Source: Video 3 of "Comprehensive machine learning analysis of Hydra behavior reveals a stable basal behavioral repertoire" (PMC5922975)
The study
The authors film the small freshwater cnidarian Hydra moving freely, label its behaviors by eye, and develop a computer-vision and machine-learning method to recognise and count them from motion and shape in the video.

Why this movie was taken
It is one of a set of short clips, each chosen as an example of one behavior label used in the manual annotation. A single Hydra polyp (Hydra vulgaris, AEP strain) is free to move in a 3.5 cm plastic petri dish; no treatment is mentioned for this clip. It is seen through a widefield dissecting microscope, lit from the side over a dark surface, so the animal is bright on black. There is no fluorescent marker. The animal has a body column with tentacles around the mouth at one end and a foot at the other. Single panel. Recorded at 5 Hz and played 20 times faster; the printed clock runs from 0.0 to 32.4 s in the usable frames. No scale bar is given.

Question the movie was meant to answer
What do the body column and the tentacles each do over the clip, in shape, position and orientation, and when?

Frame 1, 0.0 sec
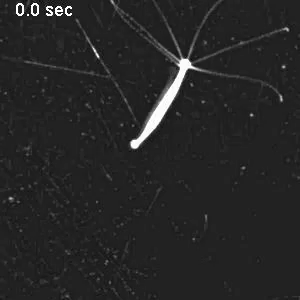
The animal is a single Hydra polyp, at rest and well extended. Its body is a two-layered epithelial tube around a water-filled gut, with a mouth cone and tentacle ring at one end and an adhesive basal disc at the other. Both layers are made of muscle cells: from other work, ectodermal fibres run lengthwise and shorten the column, while endodermal fibres run around it and make it longer and thinner by squeezing the enclosed fluid. Diffuse nerve nets in both layers coordinate them, so bending needs uneven shortening between sides, and whole-body contraction needs most of the ectoderm to fire together. Tentacles carry similar muscle plus stinging cells, and can move separately from the column.

The clip asks which of these parts acts, and when. Here the column is long, slender and only gently curved, widest in the gastric region and narrowing to a stalk that ends in a rounded foot, probably stuck to the dish. About six thin tentacles fan out from the head, some reaching beyond the view; two visible tips are bright and one tentacle hooks near its end. Such long tentacles and column suggest low tone in the longitudinal muscle, with no contraction under way. A single frame cannot show whether anything is already moving.

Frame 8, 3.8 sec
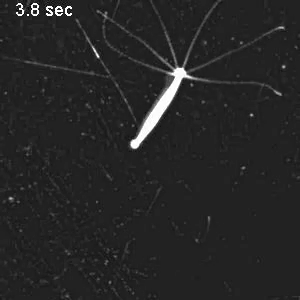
The polyp moves its tentacles first, and then its column begins to shorten. By 1.2 s, with the head still in place, one tentacle has swung away from the neighbour it lay beside, and it goes on to bow outward. The tips of both come into view by 2.4 s, still before the head moves, so the head cannot be towing them. Uneven shortening of longitudinal muscle along these tentacles probably drives this, although slow flow could contribute, and the still column shows that tentacles can move on their own here.

After 2.4 s the head draws toward the foot, faster by 3.8 s, leaving the column roughly a tenth shorter and a little straighter. The foot does not shift, which supports its being attached. This fits early, modest activation of ectodermal longitudinal fibres; tilting of the column out of the image plane could also shorten its outline. The bases of the far-side tentacles travel with the head while their tips move much less, and the hooked tentacle partly straightens. These two stay long, so they are probably being towed rather than contracting.

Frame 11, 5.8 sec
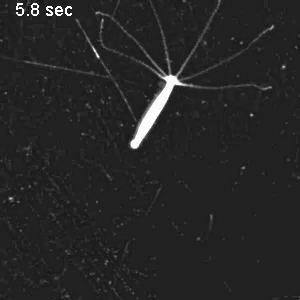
The polyp keeps shortening its column, steadily rather than in one sudden twitch. The head is drawn toward the unmoved foot almost along the body's own axis, and the column loses a little over a tenth of its visible length in 2 s. The gastric region looks slightly stouter, as expected if ectodermal longitudinal fibres pull against a nearly constant volume of gut fluid. This favours real contraction over tilting, though a single view cannot exclude some tilt. With little change in column direction, the pull is probably fairly even around the body.

The tentacles do not contract with it. The two far-side tentacles with visible tips keep nearly their full length, and their tips now travel with the head, strengthening the towing idea. Near the ends, tentacles also reshape: the bowed one sharpens into an elbow and its tip separates from the neighbour it crossed, while that neighbour's tip hooks. Local muscle activity could do this, but so could water drag on trailing ends.

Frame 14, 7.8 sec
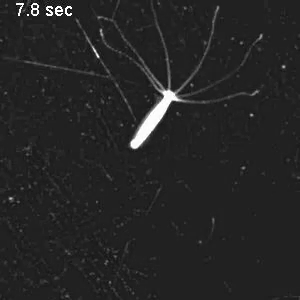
The polyp's contraction strengthens: the column loses a little under a fifth of its visible length in 2 s, about one and a half times the fraction lost in the previous 2 s, and the head moves fastest toward the end. The foot still holds, so nearly all the shortening appears as head retreat. The column thickens, and the stalk now blends into the foot where a narrower neck stood before, so shortening probably includes the lower body. More ectodermal fibres firing, or repeated nerve-net bursts adding up, could explain the gain. The column also leans about 5 degrees, so the pull may be slightly uneven.

The tentacles remain long but fold into a narrower, forward-curving cup. Their bases retreat with the head while outer parts lag, as expected of flexible arms dragged through water. One far-side tentacle looks about a tenth shorter, from mild contraction or tilt. A tip previously beyond the view is towed in, and the sharp elbow on the bowed tentacle relaxes into a smooth curve.

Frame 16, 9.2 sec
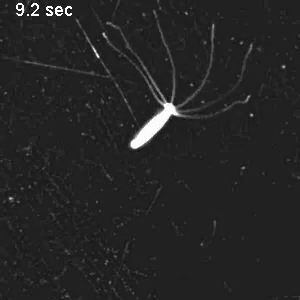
The polyp is still contracting at about the same speed, but its pull is becoming lopsided. The column loses roughly another sixth of its visible length in 1.4 s and grows stouter, again consistent with longitudinal shortening around retained gut fluid. It also swings nearly 10 degrees about the fixed foot, toward the side with the far-side tentacles, so the head no longer retreats along the body axis. Because the column stays fairly straight, the bend is probably low, near the stalk, where ectodermal fibres on that side may be pulling harder. A passive pivot on the basal disc could look similar.

The tentacles respond in two ways. On the side away from the lean, the bowed tentacle straightens as its base leaves its lagging tip behind, which supports towing. The far-side tentacles curve more strongly forward, probably from drag; the lowest also spans slightly less and hooks more at its tip, so mild local contraction is possible. None shortens as strongly as the column, so contraction remains mainly a column event.

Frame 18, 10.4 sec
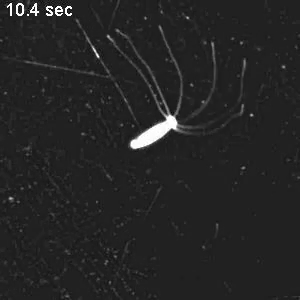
The polyp is now bending as much as it is contracting. Its column loses another seventh or so of its visible length in 1.2 s, at a steady rate, and grows a little stouter. Meanwhile it swings about 14 degrees further around the fixed foot, in the same direction as before and faster toward the end, so the head now moves mostly sideways. Continuing activity all around the ectoderm, with stronger shortening on the inner side of the lean, would explain both. The column stays nearly straight, so the turn is still at or near its base; a pivot on the basal disc remains possible.

The tentacle crown does not turn rigidly with the column. On the side away from the lean, tips lag and one tentacle straightens as its base leaves, favouring towing. On the leaning side, tips descend roughly with the head but arms cup more strongly. Their spans shrink only slightly, mostly through this curvature, so any tentacle contraction is weak.

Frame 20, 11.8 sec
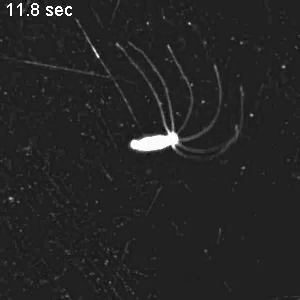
The polyp is now bending more than contracting. Its column swings about 20 degrees further around the fixed foot in 1.4 s, somewhat faster than before and in the same direction. It shortens by only about a tenth, mostly early in the interval, and stays stout. Ectodermal activity shared around the whole column is therefore probably easing or nearing its limit, while an asymmetric pull persists. The column still turns almost as one piece, and its leading side bulges slightly rather than curving inward. This keeps the turn at the stalk or basal disc and argues against uniform bending along the column.

The tentacles continue to look towed. Their tips turn less far than the column, so the arms trail behind it. Those on the trailing side leave the head almost at right angles to the column and stay long. Those on the leading side form deeper arcs, with modestly smaller spans, so drag explains most of this and any contraction there remains weak.

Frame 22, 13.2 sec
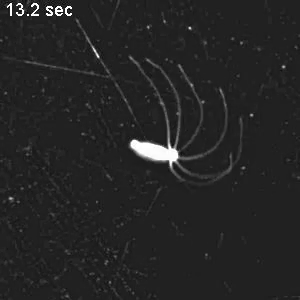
The polyp has stopped shortening and is now almost purely swinging. The column keeps the same visible length to within a few percent and does not re-extend, so ectodermal longitudinal fibres are probably holding tension. Meanwhile it turns about 25 degrees around the fixed foot in 1.4 s, at a fairly steady rate slightly above the last one. Whole-body shortening and turning thus separate in time, as expected if a lopsided pull outlasts the shared contraction. The foot now sits as a small knob at an angle to the column, and the leading side still bulges, which points to a hinge at the short stalk or basal disc. Slow tilt out of the plane could hide small length changes.

The tentacles still follow rather than lead. Their tips move along with the head, but the arms turn only about a third as far as the column. Leading-side bases turn with the head while outer parts curl back, shrinking those spans by roughly a tenth, so drag suffices and mild contraction remains only possible.

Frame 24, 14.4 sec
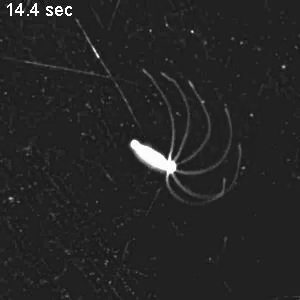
The polyp keeps turning its shortened column, but more slowly: about 16 degrees in 1.2 s, against 25 degrees in the previous 1.4 s. The foot still holds, and the turn is shared evenly across the interval. The lopsided pull has probably weakened, or the hinge near the stalk resists it more. The column is also starting to re-extend: it gains about 8% in visible length, evenly through the interval, and the stalk thins slightly while the gastric region stays as wide as before. The ectodermal fibres have therefore probably begun to slacken, although they still keep the column far shorter than at the start; a slight change of tilt could add to the gain.

The tentacles now keep up better, turning roughly half as far as the column or more, with tips travelling farther than the head. Trailing arms are expected to catch up when their bases slow, which fits drag and elastic recoil, though activity at their bases could contribute. Trailing-side arms bow more and span about 5% less, while leading-side hooks persist, with no strong tentacle contraction.

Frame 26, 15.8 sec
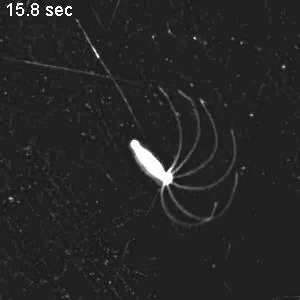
The polyp keeps re-extending while it still swings. Its column gains about a tenth in visible length over 1.4 s, steadily. The gastric region stays as stout as before, but the stalk thins further, so the column tapers more smoothly toward the foot, and a narrowing appears just behind the head. Tilt alone would change length without thinning the body, so this supports real lengthening that starts at the two ends of the column. Ectodermal longitudinal fibres are probably relaxing, with elastic recoil of the mesoglea or endodermal circular fibres lengthening the fluid-filled tube; the movie cannot separate these.

The column turns another 14 degrees or so about the fixed foot, at a rate nearly a third lower than before. Bending thus outlasts shared contraction, as if one side keeps more tension while overall tone falls.

The tentacles catch up further, turning over half as far as the column, with tips moving about twice as far as the head. Trailing-side arms bow more, while leading-side spans barely change. The rearmost trailing arm spans about a tenth less and is also some 7% shorter along its own length, so mild contraction or tilt of that arm adds to recoil and drag.

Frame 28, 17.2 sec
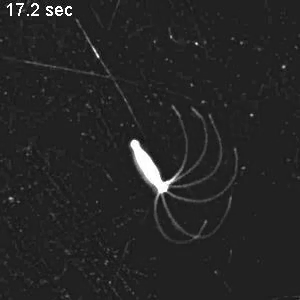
The polyp keeps re-extending while its swing slows. The column turns only about 10 degrees in 1.4 s, at a fairly even rate, against about 14 in the previous interval, and in the same direction around the unmoved foot. It gains about 7% in visible length. The stalk is thinner again and the gastric region is only marginally narrower, so longitudinal tone is probably still falling. The lopsided pull may be fading too, or relaxation may be uneven between sides. Re-extension is slow: the column remains far shorter than at the start.

The tentacle crown now turns about as far as the column, roughly 9 to 13 degrees, so its lag has stopped growing. This is expected of towed arms once the head slows, although active turning at their bases would look similar. Most arms keep their length. The rearmost trailing arm spans about a tenth less, and well over half of that loss is along its own length rather than from bowing, so it is probably contracting mildly or tilting out of view while its neighbours are not.

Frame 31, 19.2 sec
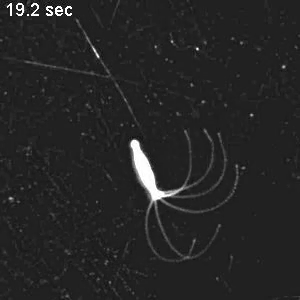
The polyp keeps relaxing lengthwise while its swing goes on slowing. The column gains about 7% in visible length over 2 s, evenly, and keeps a thin stalk next to the foot below a still stout gastric region. Tension in the ectodermal longitudinal fibres is probably still falling, though slight tilt could account for part of so small a gain. The column turns about 9 degrees in the same direction around its fixed foot, spread through the interval, at little more than half its previous rate. The lopsided pull is therefore probably fading but has not gone.

The tentacles turn roughly as far as the column or further, about 8 to 18 degrees, with trailing tips travelling two to three times as far as the head. This fits recoil and catching up from their earlier lag. The leading-side spans recover slightly. The rearmost trailing arm spans over a tenth less, as its base gathers beside its neighbours, and about a tenth of its own visible length goes too. The arms on the far side of the trailing group keep their length, so local contraction of this arm is likely, although tilt is not excluded; general tentacle contraction is not seen.

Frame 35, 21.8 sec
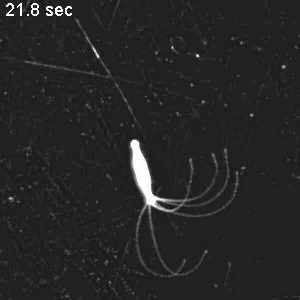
The polyp's swing is dying away as its column slowly re-extends, and the tentacles now move more than the body. The column turns only about 7 degrees around the fixed foot in 2.6 s, in the same direction, and gains about 6% in visible length. Residual one-sided tension is therefore probably small, with ectodermal longitudinal fibres still slackening; slight tilt could explain so small a gain.

Most tentacle tips travel two to four times as far as the head. The two leading-side arms open, regaining roughly 7% and 16% of their spans, consistent with drag falling and their curves recoiling. The rearmost trailing arm behaves differently: from 19.8 s its base sweeps across its neighbours and curls into a J, cutting its span by about a fifth, while its length along the curve falls by less than a tenth. Most of this change is therefore bending. Towing alone explains it less well, so local bending at that base is likely, although slight rotation of the head about its axis could also make the bases cross in this view.

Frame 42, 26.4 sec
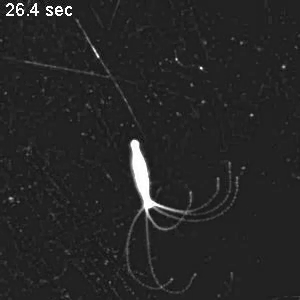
The polyp's column has almost settled, while its tentacles keep rearranging. The column turns only about 3 degrees about the fixed foot in 4.6 s, mostly before 24.4 s, so the one-sided pull has probably become too weak to move it much further. The column gains about 5% in visible length, suggesting continued slow relaxation of longitudinal fibres, though slight tilt could give the same.

Most tentacle tips travel several times as far as the head, slowing toward the end. The leading-side arms open further, each regaining a tenth or slightly more of its span, as expected of recoil. The J-shaped trailing arm swings its base about 25 degrees past its neighbours and opens into a rounder loop, with little change in traced length. Because it outruns adjacent arms, local bending at its base looks more likely than head rotation alone. Its original neighbour loses about 7% of its visible length while the other two trailing arms do not, so that arm may be contracting slightly or tilting. Loose particles nearby drift the same way as the tips, so slow water flow may also carry the arms.

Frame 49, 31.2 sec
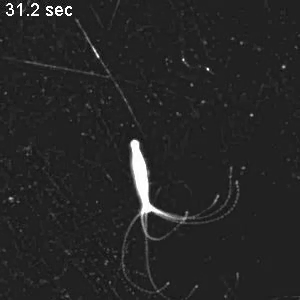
The polyp's column has almost finished turning but keeps lengthening, while two tentacles reshape on their own. The column gains about 6% in visible length over 4.8 s, with only about 2 degrees of turn around the fixed foot. Lopsided tension is therefore nearly gone, and longitudinal fibres are probably still slackening, though tilt could mimic part of so small a gain. The column is still far shorter than at the start.

The two longest trailing arms advance about as far as the head, so they are simply carried. The J-shaped arm moves several times farther: its base swings across the neighbouring long arm as its loop and tip descend, which again points to local bending. The shortest of the other trailing arms unhooks near its end and looks about a tenth shorter along its length, so mild contraction or tilt is possible. Loose particles now drift across the path of these tips, which weakens my earlier suggestion that water flow carries the arms.

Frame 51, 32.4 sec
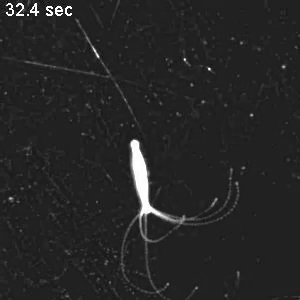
The polyp's column has come to rest, while two tentacles keep adjusting slightly. Over 1.2 s the column does not measurably turn about its attached foot, and its length gain of about 1% is too small to separate from tilt. One-sided tension has therefore probably gone or is balanced by the stalk's stiffness, and lengthwise relaxation is at most slow.

The two longest trailing arms and the leading-side arms barely move beyond the head's tiny advance. The J-shaped arm keeps shifting its base across the neighbouring long arm, and its tip moves many times as far as the head. The shortest of the other trailing arms draws its tip slightly inward. With the column still, towing cannot explain these movements; local muscle activity is likely, though slow recoil or weak flow remains possible.

Over the clip, the column thus shortened first, then swung well over 100 degrees from near its base, and only partly re-extended. The tentacles mostly followed. Four stayed long throughout, but the J-shaped arm and its original neighbour lost nearly a third of their visible length.

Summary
The polyp contracts and turns its column about a foot that holds throughout, so almost all the movement appears at the head. It starts long and slender. After 2.4 s the column shortens gradually and thickens, to roughly half its visible length by 9.2 s and about two fifths by 11.8–13.2 s. By then it is about 1.4 times as wide, close to what a constant volume predicts, which fits ectodermal longitudinal fibres pulling around retained gut fluid better than tilting.

From about 8 s the pull becomes lopsided. The column swings nearly as one piece from near its base, fastest around 11–13 s, when shortening is ending. From about 13 s it slowly re-extends, stalk first, probably as longitudinal tone falls, while turning continues ever more weakly and largely ends by 24.4 s. By 32.4 s it has turned roughly 135–140 degrees and regained about 70% of its starting visible length.

Most tentacles are towed, lag behind, then catch up, and four stay long. One bows out by 1.2 s, before the head moves. Two neighbours on the trailing side lose nearly a third of their visible length: one from about 14 to 22 s, as it bends into a J from 19.8 s, and the other mainly after 19 s. Muscle and nerve activity are inferred, not seen.

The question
The movie answers this clearly for the column and partly for the tentacles. The column is long and gently curved at 0.0 s. By 9.2 s it is short, stout and leaning. At 14.4 s it has swung through about a right angle from its starting orientation and is still short. It is longer at 19.2 s, with a thin stalk and a stout gastric region, and near rest at 32.4 s.

The six tentacles fan out at first, cup forward by 9.2 s, arc behind the swing at 14.4 s, and partly open and regroup by 32.4 s. Which of their movements are active remains uncertain, because drag, recoil and projection can look alike. One view also cannot exclude some column tilt.

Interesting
1. The column shortens by over half, while the tentacles that can be followed shorten with it by no more than about a fifth. In a contraction-burst clip from the same set, the column becomes a ball and the tentacles end as short stubs. Column and tentacle muscle may be recruited separately here; in other work the contraction-burst circuit is described as absent from the tentacles (PMC8144215). I am confident of the difference, less of its cause. Calcium imaging of ectodermal muscle and neurons in both regions would test it.

2. Turning outlasts shortening, and the column stays nearly straight, which suggests a basal hinge with one-sided tension. In the bending clip from the same set the column itself curves into a hook. I am moderately sure; a pivot on the basal disc could look the same. Side-view imaging with marked stalk cells, plus calcium imaging of opposite flanks, would separate these.

3. Loose particles drift in roughly the swing's direction, about four times faster between 9.2 and 19.2 s than before and about twice as fast as after. Through the main swing the head moves two to three times faster than they do, so this flow probably does not carry the column; the polyp may be stirring the water. Once the head slows, after about 19 s, its speed is close to the drift, so flow could still help move tentacle tips, including the J-shaped arm, and I am only moderately sure that arm bends actively. Tracer beads at several depths, with muscle calcium imaging, would test this.

